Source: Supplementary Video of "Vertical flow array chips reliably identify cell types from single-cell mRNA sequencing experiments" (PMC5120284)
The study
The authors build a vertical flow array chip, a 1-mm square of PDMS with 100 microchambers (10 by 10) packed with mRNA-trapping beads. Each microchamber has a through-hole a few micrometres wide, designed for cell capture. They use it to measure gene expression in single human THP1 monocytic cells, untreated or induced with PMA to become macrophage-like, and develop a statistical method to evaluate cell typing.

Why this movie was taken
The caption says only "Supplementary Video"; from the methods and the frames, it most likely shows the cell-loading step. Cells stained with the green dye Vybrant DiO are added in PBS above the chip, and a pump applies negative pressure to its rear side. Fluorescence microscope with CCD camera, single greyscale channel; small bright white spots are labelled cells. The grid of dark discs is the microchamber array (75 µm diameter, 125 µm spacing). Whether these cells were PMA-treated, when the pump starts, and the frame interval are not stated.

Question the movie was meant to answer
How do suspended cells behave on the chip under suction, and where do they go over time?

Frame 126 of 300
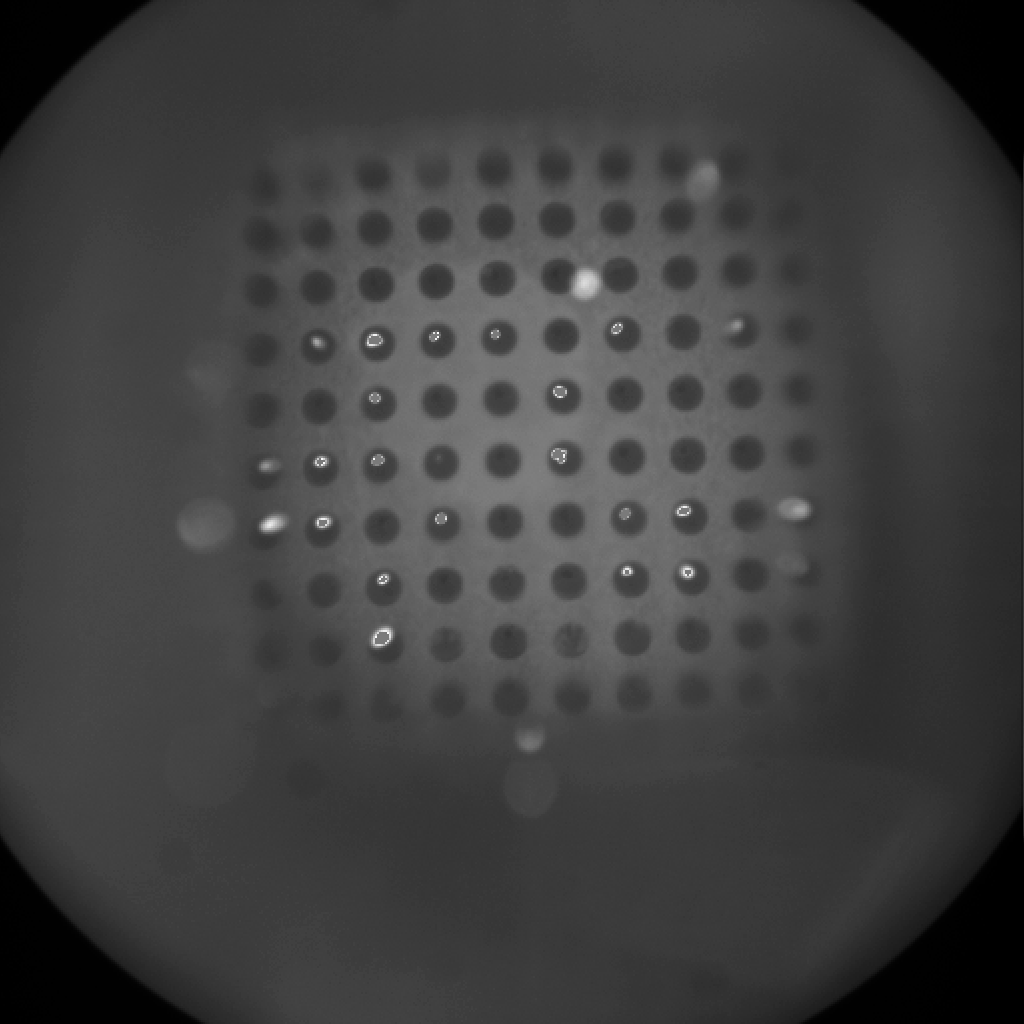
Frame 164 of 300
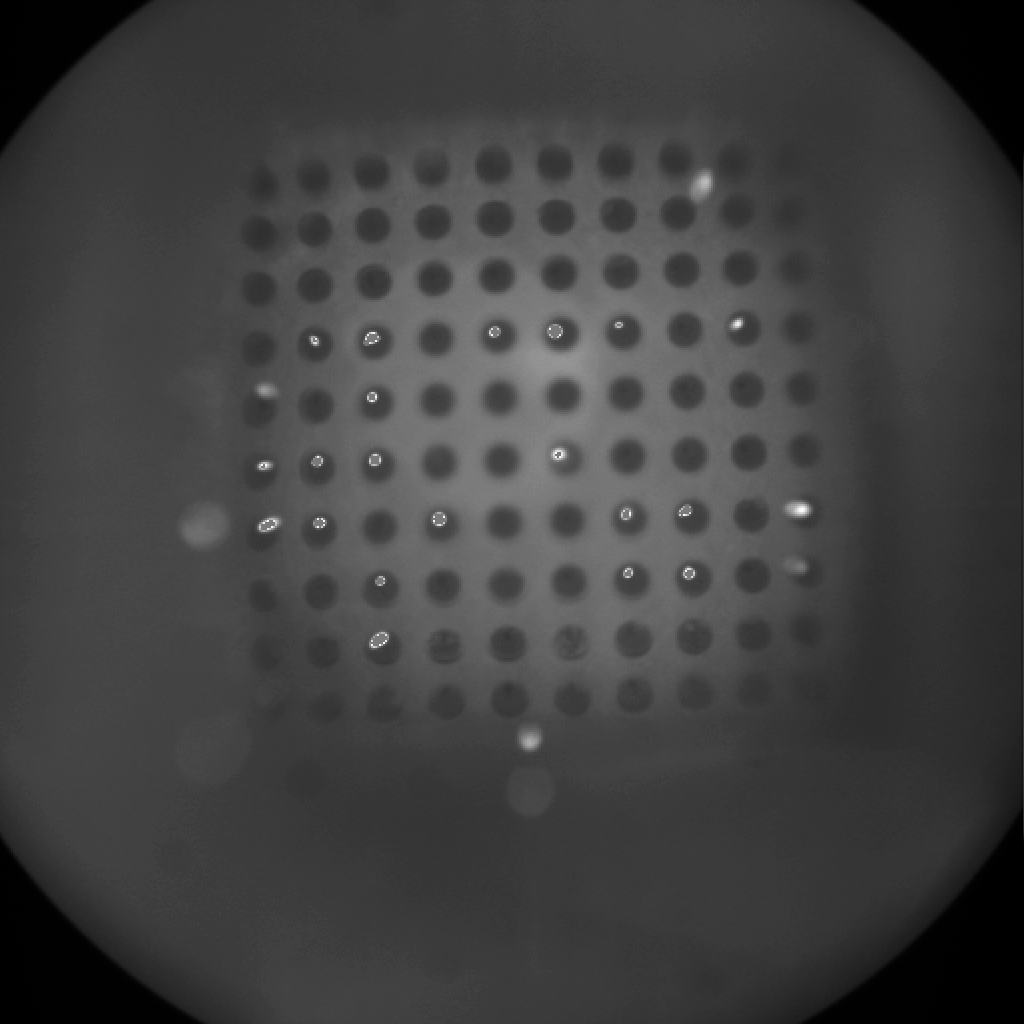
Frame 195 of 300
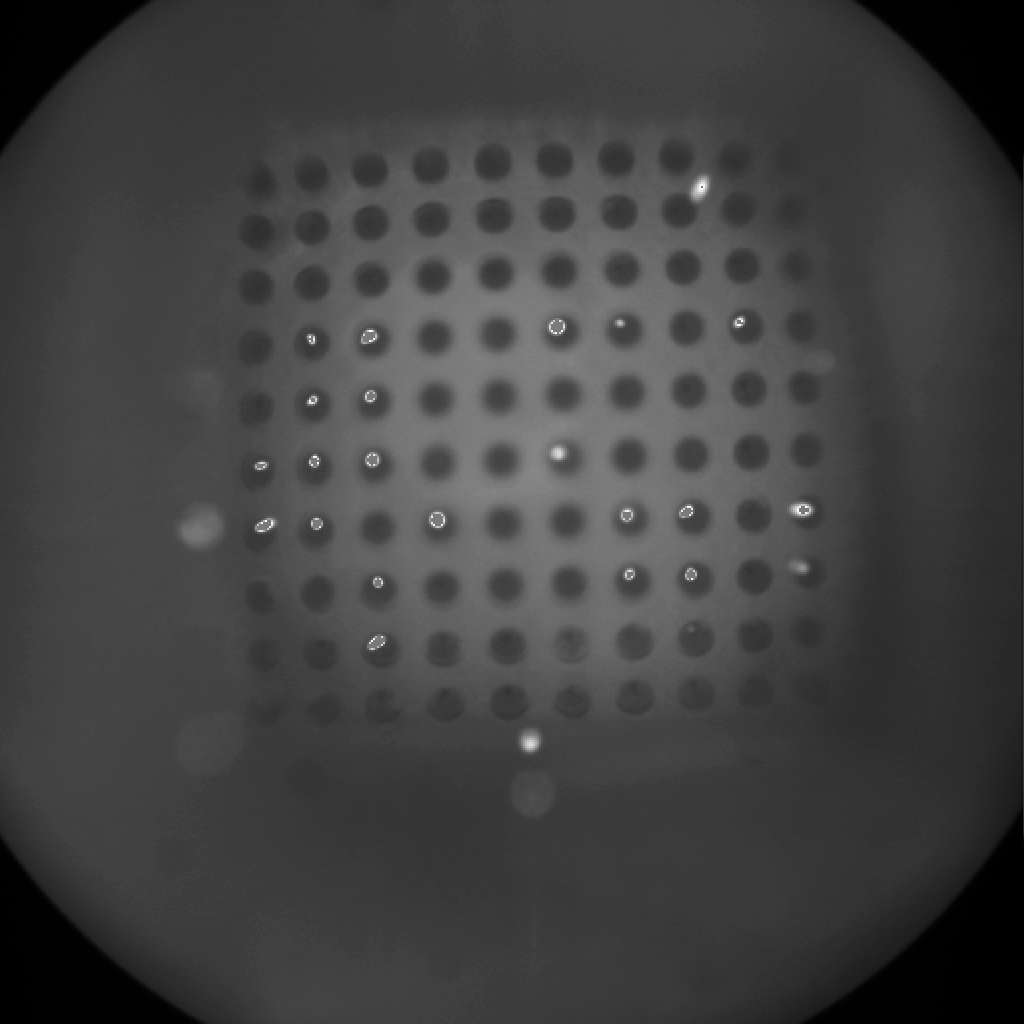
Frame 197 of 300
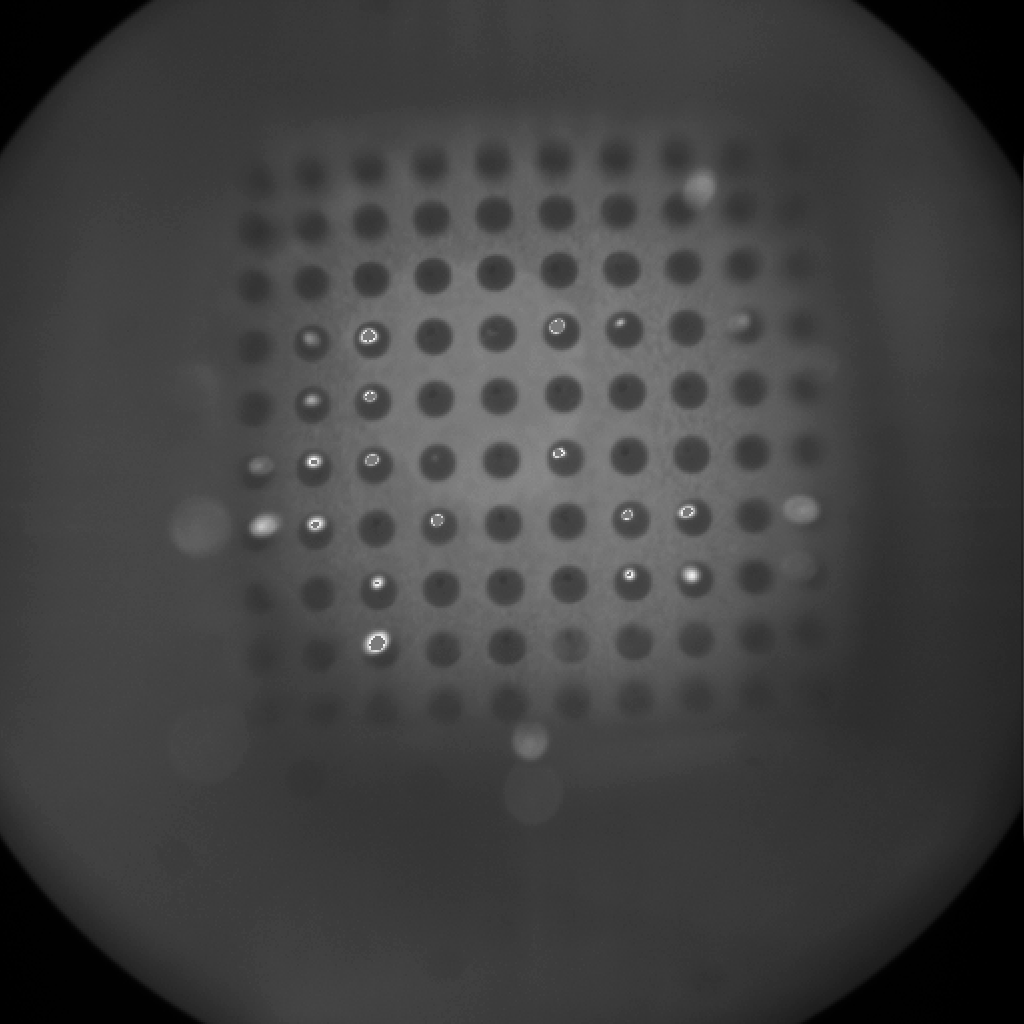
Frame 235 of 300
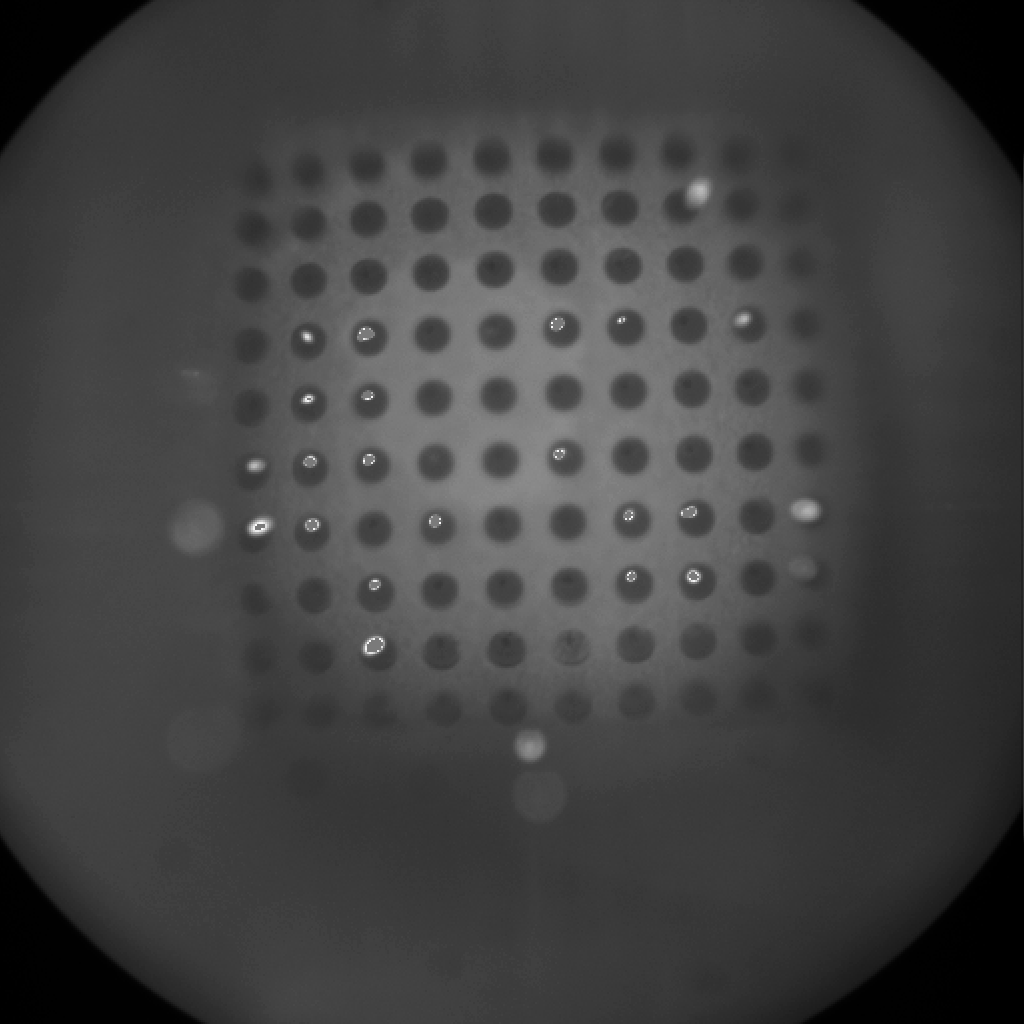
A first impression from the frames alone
Held cells are lost only from the middle of the array. Seen: by my count, about six chambers in this central block held a cell at some time from frame 126 on. Four lost it: row 4 column 4 (frames 137-146), row 5 column 6 (154-163), row 4 column 5 (164-171) and row 6 column 6 (274-282). The row 4 column 6 cell is compacting at the end. About 18 cells held outside the block at frame 154 all remain. The notes put retention down to each cell's size, stiffness or hole width; this pattern suggests position also matters. Inference: suction may stretch central holes wider if the chip bows, or the pressure drop may be larger there. Caveats: the block was chosen after seeing the losses, and three of the four lost cells had arrived late (about frame 103 or later), so arrival time is confounded with position.

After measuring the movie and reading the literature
Trapped cells slip through a bulging chip's middle
On one chip, four of five labelled cells held by suction in the middle of a grid of tiny holes were later lost, against none of 21 held elsewhere at that stage, and the middle of the chip also stretched and lost focus most; why the cells were lost is untested.

The limits come first. There is one movie of one chip, hole width cannot be resolved, and for cells arriving after frame 100 position and arrival time cannot be separated (3 of 4 lost inside, 0 of 2 outside, p=0.40).

The film shows labelled cells sucked onto a 10 by 10 grid of holes. I followed all 100 chambers through 300 frames. The four named losses are real: chambers 4,4 (frame 138), 5,6 (159), 4,5 (166) and 6,6 (about 279). From frame 126, four of five held cells in rows 4-6, columns 4-6 are lost and none of 21 elsewhere (p=0.0003). Allowing for the block being picked afterwards gives p=0.003; distance from the centre alone gives p=0.0005.

'Only' is too strong. Earlier, a held cell at 8,2, far from the middle, fades away by about frame 90, and cells pass quickly through 6,8 and 7,3 outside as well as 6,4 and 4,6 inside. With 8,2 the scan weakens to p=0.015; counting every arrival, six of seven central ones are lost against three of 24 (p=0.0007).

Exit is downward for 5,6, whose later glow exceeds every control; for the other three the glow is within the control range, so downward exit there is inferred from the crops.

The guess that the chip bows has support. Between frames 98 and 296 central spacing grows 9%, against 3-7% near the edges, while disc radius does not visibly grow. Central discs blur while outer ones do not, before and after a refocus. A faint ring of about 240 um pulses ten times and stops near frame 238; I infer a pocket below. It predicts loss only weakly (3 of 6 inside, 1 of 20 outside, p=0.028), and losses do not follow its pulses. That deformation causes the losses is untested.

Hole 4,6 apparently passed one cell and later held another for 160 frames, so fixed hole width is not the whole account. None of eight outside arrivals from about frame 73 was lost, against three of four central ones (p=0.018), but that cut-off was chosen afterwards.

The paper does not mention loss by position in the passages read. By eye its maps of 34 chips are not depleted centrally, which speaks against a general central failure, though they score mRNA, not retention. Escape above a critical pressure and bowing of clamped PDMS are known. This is a new case of a known kind.

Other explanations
1. Chance clustering of wide holes or soft or small cells (about 35%). For: four events, one chip; losses also at 8,2, 7,3, 6,8; holes are laser-made, 3-5 um in one passage and 5-7 um in another. Against: scan p=0.003-0.015; hole 4,6 apparently passed one cell at f89-91 (refocus at f91 clouds this) and later held another for 160 frames.

2. Arrival time, or rising pressure per open hole (about 20%). For: three of four lost cells arrived at f101-122; from f100 on the comparison is empty (3 of 4 against 0 of 2, p=0.40). Against: 4,5 arrived at f48; none of eight outside arrivals from f73 on was lost (p=0.018), though 4,8 was watched only 15 frames; risk-set products p=0.0012 (calendar) and 0.0009 (age), ring-inside grouping.

3. Release upward or sideways (below 5%). Against: no free cell drifts away; 5,6 leaves a glow beneath. For: the glow test alone does not prove downward exit for 4,4, 4,5 and 6,6.

4. Focus or bleaching (below 3% for the four). Against: losses take 1-5 frames, neighbours stay bright. Possible for 8,2 and 10,1.

5. Magnification drift instead of stretch: not excluded for part of the expansion; disc radius does not grow with pitch, but it is coarse.

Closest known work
Nearest opened: PMC10538085: a cell escapes a gap above a critical pressure that scales with modulus and (cell/gap)^2. Same: pressure-driven escape from a trap. Differs: side-flow pillar traps; array position not considered in the passages read.

PMC6190036 (opened): edge-clamped PDMS membranes deform under pressure. Same: bowing of a soft sheet. Differs: no holes or cells.

PMC13101962 (opened): vertical-flow porous PDMS chambers, 90-92% capture; no central loss in the passages read.

PMC5120284 (source, opened): same chip; yield, not loss by position.

Left as new: on one chip, 4 of 5 central held cells lost against 0 of 21 elsewhere from f126, with the largest stretch and blur in the middle. Searches gave no paper reporting this.

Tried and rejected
- Glow after loss as general proof of downward exit: run against no-loss controls, clear only for 5,6.
- Cell shrinkage before loss: rejected; saturation and refocusing change the area of stable cells too.
- Local sharpness following the ring: no consistent correlation, |r| at most about 0.35.
- Losses locked to ring phase: f138, f159, f166 and f279 against peaks at f142, f163, f178 and none late.
- Halo search around 7,3 and 6,4: contaminated by moving cells; only difference images used for 7,3.
- Ring-inside grouping with later arrivals: p=0.24-1.0.
- Hole width: not resolvable (about 2 um per pixel).
- Spot at 10,1 (f75-90): too defocused to count.

